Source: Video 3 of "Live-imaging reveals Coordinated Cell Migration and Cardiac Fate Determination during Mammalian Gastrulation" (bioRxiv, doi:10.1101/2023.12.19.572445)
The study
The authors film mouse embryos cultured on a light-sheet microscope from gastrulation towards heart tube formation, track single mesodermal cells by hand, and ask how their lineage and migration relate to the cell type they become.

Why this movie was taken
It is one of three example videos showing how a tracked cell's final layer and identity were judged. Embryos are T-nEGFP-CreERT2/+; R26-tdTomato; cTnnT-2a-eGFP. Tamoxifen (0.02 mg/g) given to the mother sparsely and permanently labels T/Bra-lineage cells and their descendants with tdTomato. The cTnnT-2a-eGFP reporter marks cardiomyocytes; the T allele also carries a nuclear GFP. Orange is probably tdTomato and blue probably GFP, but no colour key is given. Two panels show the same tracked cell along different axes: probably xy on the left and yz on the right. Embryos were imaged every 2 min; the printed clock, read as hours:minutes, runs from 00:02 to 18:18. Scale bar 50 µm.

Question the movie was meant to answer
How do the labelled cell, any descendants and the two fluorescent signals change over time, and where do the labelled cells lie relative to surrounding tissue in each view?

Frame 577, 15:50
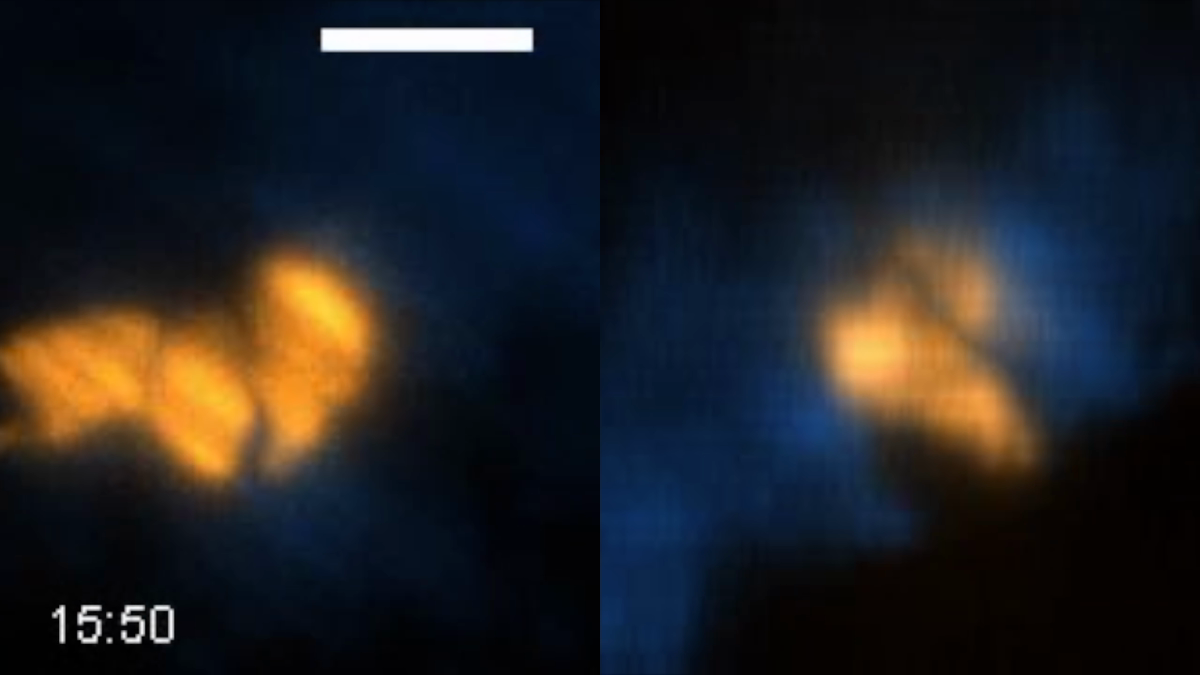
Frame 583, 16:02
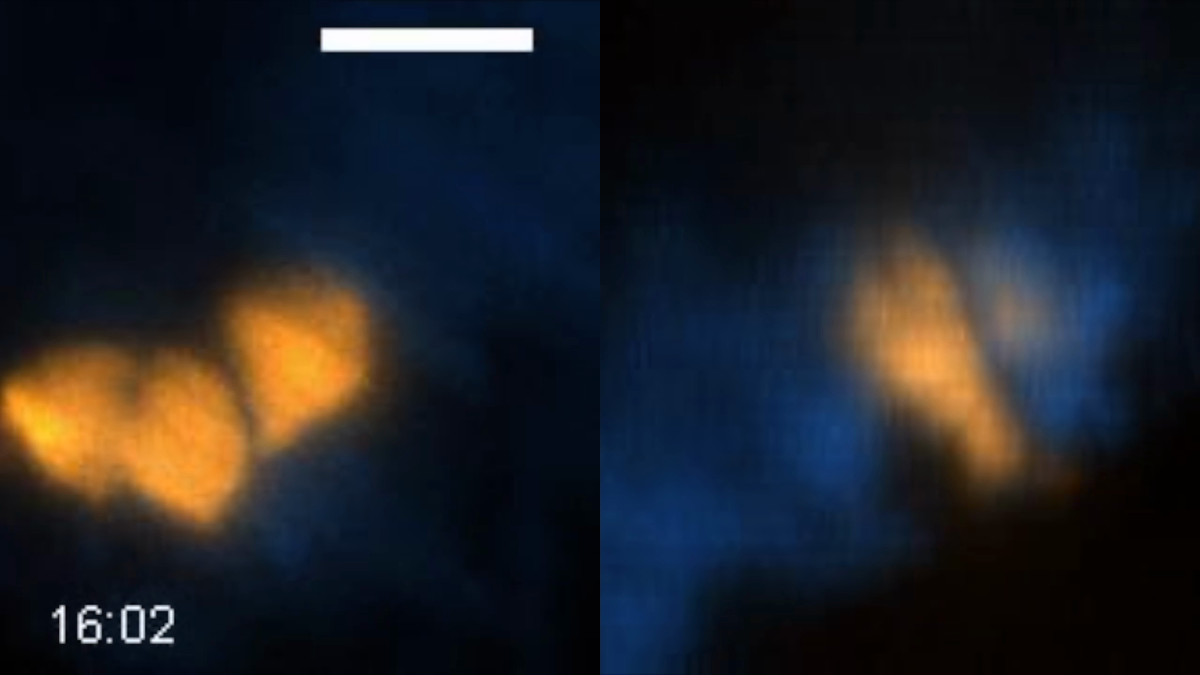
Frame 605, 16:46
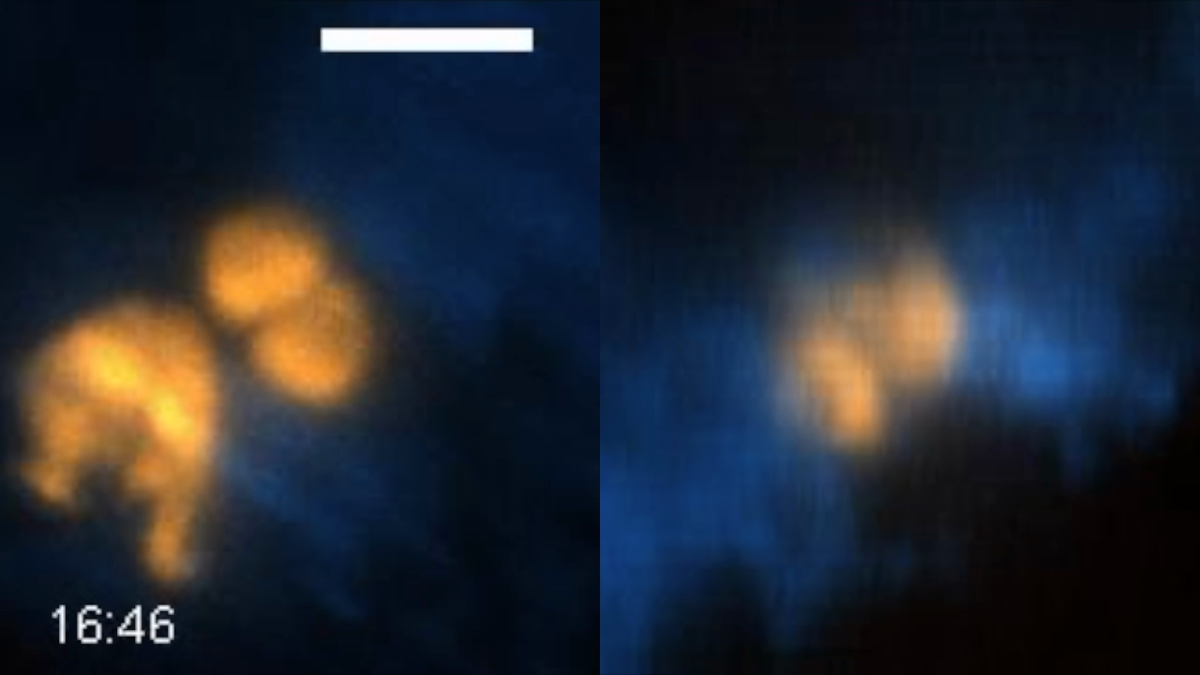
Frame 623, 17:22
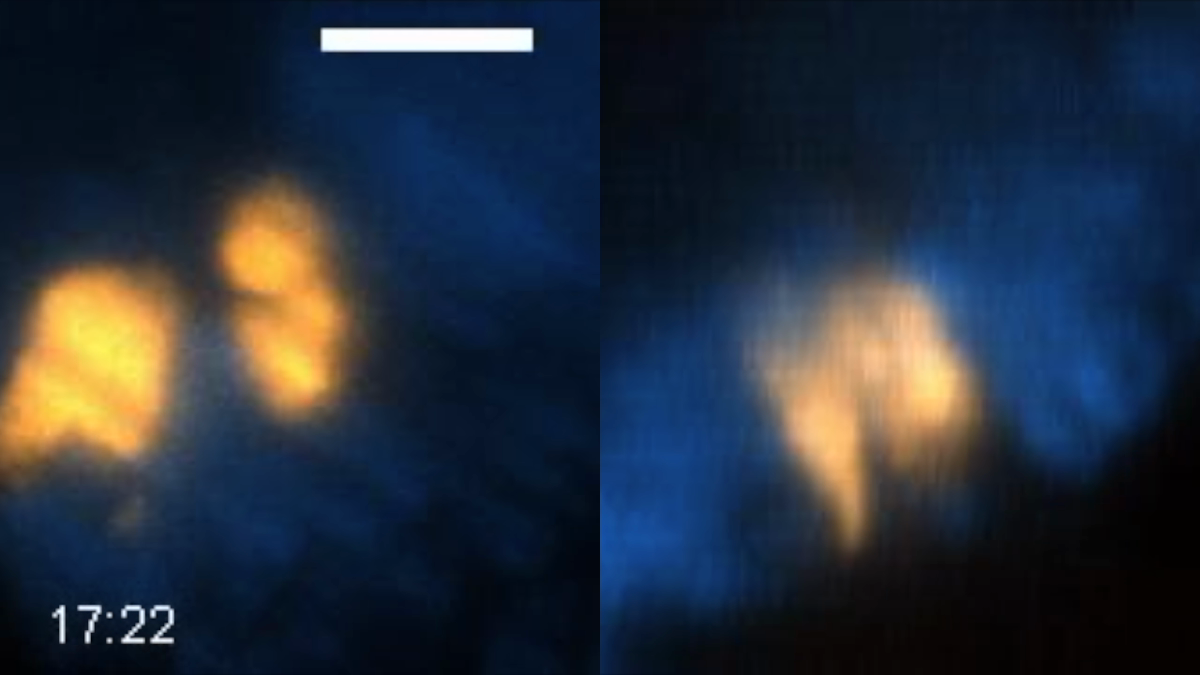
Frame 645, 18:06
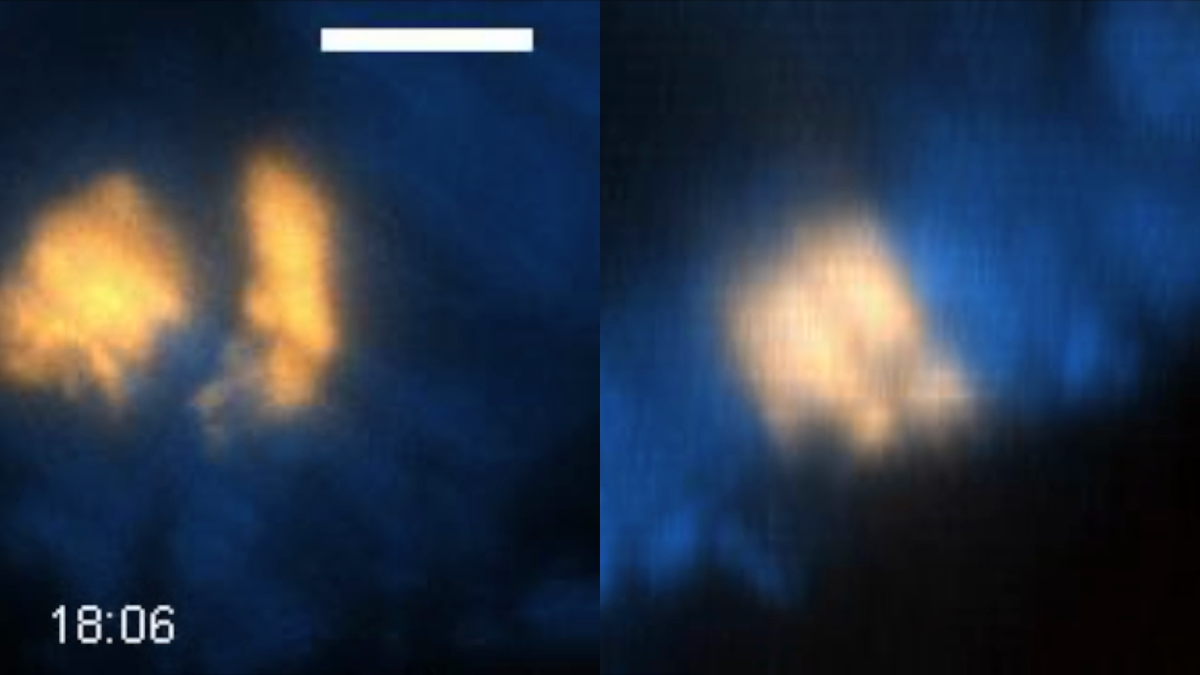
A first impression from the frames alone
A bulb-tipped process crosses the tissue edge, is lost before mitosis, and one daughter cell reaches the edge again about half an hour later. Seen: at 16:14 the tracked daughter has a narrow tail with a terminal bulb extending past the dark edge of the GFP band. By 16:46 the cell has split and the tail is gone. At 17:14 to 17:22 one new cell shows a spike reaching the same edge, and by 18:06 the pair has a broad base there. Known: mitotic cells usually release adhesions. Inference: this could be a basal or luminal attachment released for division and regained by only one daughter at first. That would be a way for a mesenchymal cell to enter a layer at cytokinesis. The tail could also be ordinary exploratory protrusion. The dark side may be endoderm, matrix or cavity, and the movie does not say which.

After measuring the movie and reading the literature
A heart precursor withdraws its process to divide
A mouse heart-muscle precursor pulls in a knob-tipped process as it rounds up to divide, and the two resulting cell bodies reach the tissue border about 20 minutes apart, which fits ordinary rounding for division; whether the border contact matters is untested.

The tests that would decide the first reader's idea, an adhesion or polarity marker and a raw volume registered to the border, cannot be run here, and only one event at a border exists. The description holds; the proposed meaning is not supported.

The authors call this cell a myocyte progenitor. The right panel is a depth section. There the cell lies among GFP-positive cells and sends a narrow, knobbed process 15-18 µm beyond a line fitted to the GFP border at 16:10-16:18, with its tip 15-21 µm from the nearest GFP signal at 16:14-16:18. The process is gone at 16:30, the cell is round by 16:38 and two cells are visible at 16:46. One lobe reaches the border at 17:10; another stays 5.5-9.8 µm short until 17:22 and arrives near 17:30. Lobe identity is uncertain, and at 17:02-17:06 the order was the reverse.

Three results favour ordinary division. First, process loss came before the split in 2 of 2 measured divisions of this lineage. At 08:50, with no GFP band displayed, reach over radius fell from 1.75 to 1.10 in xy, compared with 1.77 to 1.09 in yz for the late one; in yz the early fall was weaker, 1.45 to about 1.2. Second, staggered re-extension also occurred there, with the sister protruding by 08:58 and the tracked daughter clearly elongated at 09:34. Third, after tissue registration the spike lies 19-30 µm from the earlier knob. The two registrations disagree by up to 7 µm and the slice moves, so this shows lack of evidence for one site, not proof of two. In 1 of 2 other movies, Video 4, a cell also loses a long process, divides and protrudes again, by eye only.

Two measurements lean the other way. The cell's foot was already at or past the border from 15:46, and both lobes finally rest there by eye, although the fitted line places the last base 4.5-9 µm short. An attachment released and regained is therefore not excluded.

Rounding with loss of adhesions is textbook, and mouse mesoderm cells extend and retract long processes. Cardiac crescent imaging has described precursors rounding and leaving the endoderm. The source text and figures examined do not discuss processes around mitosis; several other figures were not opened.

Left as new is one staggered return to a border whose dark side is unidentified. Cause and function are untested. I rate it as a clear but ordinary event.

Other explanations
1. Border attachment released for division and regained first by one daughter (about 7%). For: foot past or at the border 15:46-16:26, then spike and base at the border, lag about 20 min. Against: spike 19-30 µm from bulb; stagger also seen away from any displayed border; n = 1; no marker. Not excluded, because the slice moves with the cell.
2. Tail belongs to the touching neighbour or another labelled cell (about 5%). For: the neighbour abuts and has its own bulb at 16:14-16:18. Against: hand-read y offsets differ (about 227 against 102 px) and the tail is continuous with the tracked body in frames 587-595.
3. Stagger is a slice effect or wrong lobe assignment: cannot be excluded (extra lobes 17:02-17:14, order reversed 17:02-17:06). This would weaken only the 20 min lag.
4. Dark side is endoderm, matrix, endocardial space or cavity: undecided; dark means only GFP-negative.

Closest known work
Nearest opened: PMC7423972 (passages), review: cells dismantle focal adhesions, round at mitotic entry, keep retraction fibres; rounded mitotic cells are common in vivo. Same: withdrawal and rounding. Differs: not heart, no staggered return.
PMC6450669 (passages): mouse gastrula mesoderm; long protrusions extend and retract, filopodia point to visceral endoderm basal membrane, daughters stay joined by thin protrusions. Differs: earlier stage, no border re-contact after division.
PMC5731822 (passages): cardiac crescent imaging; differentiating precursors round and leave the endoderm, divisions tracked. No tail withdrawal or staggered return in passages read.
PMC12170898 (keyword search): published version of the source.
PMC6122981 (not opened; abstract): cells disassemble adhesions, round and retract before division; CDK1 is the link.
Left as new: one roughly 20 min staggered return of two lobes to a GFP border, cause untested.

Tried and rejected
Right-panel vertical is y (rejected). Bulb is the neighbour's xy bulb (hand-read offsets differ about twofold). Spike and tail share a site (not supported). Tail loss or stagger is specific to the border (also at 08:50). The 03:42 lobes as a third division (not counted: no rounding, single again at 03:50). The neighbour's division near 15:38 as a further control: round by 15:26-15:34, unmeasured because cells merge. Reach values at 09:18-09:22 (2.13-2.24) discarded: area doubles because the sister merges.

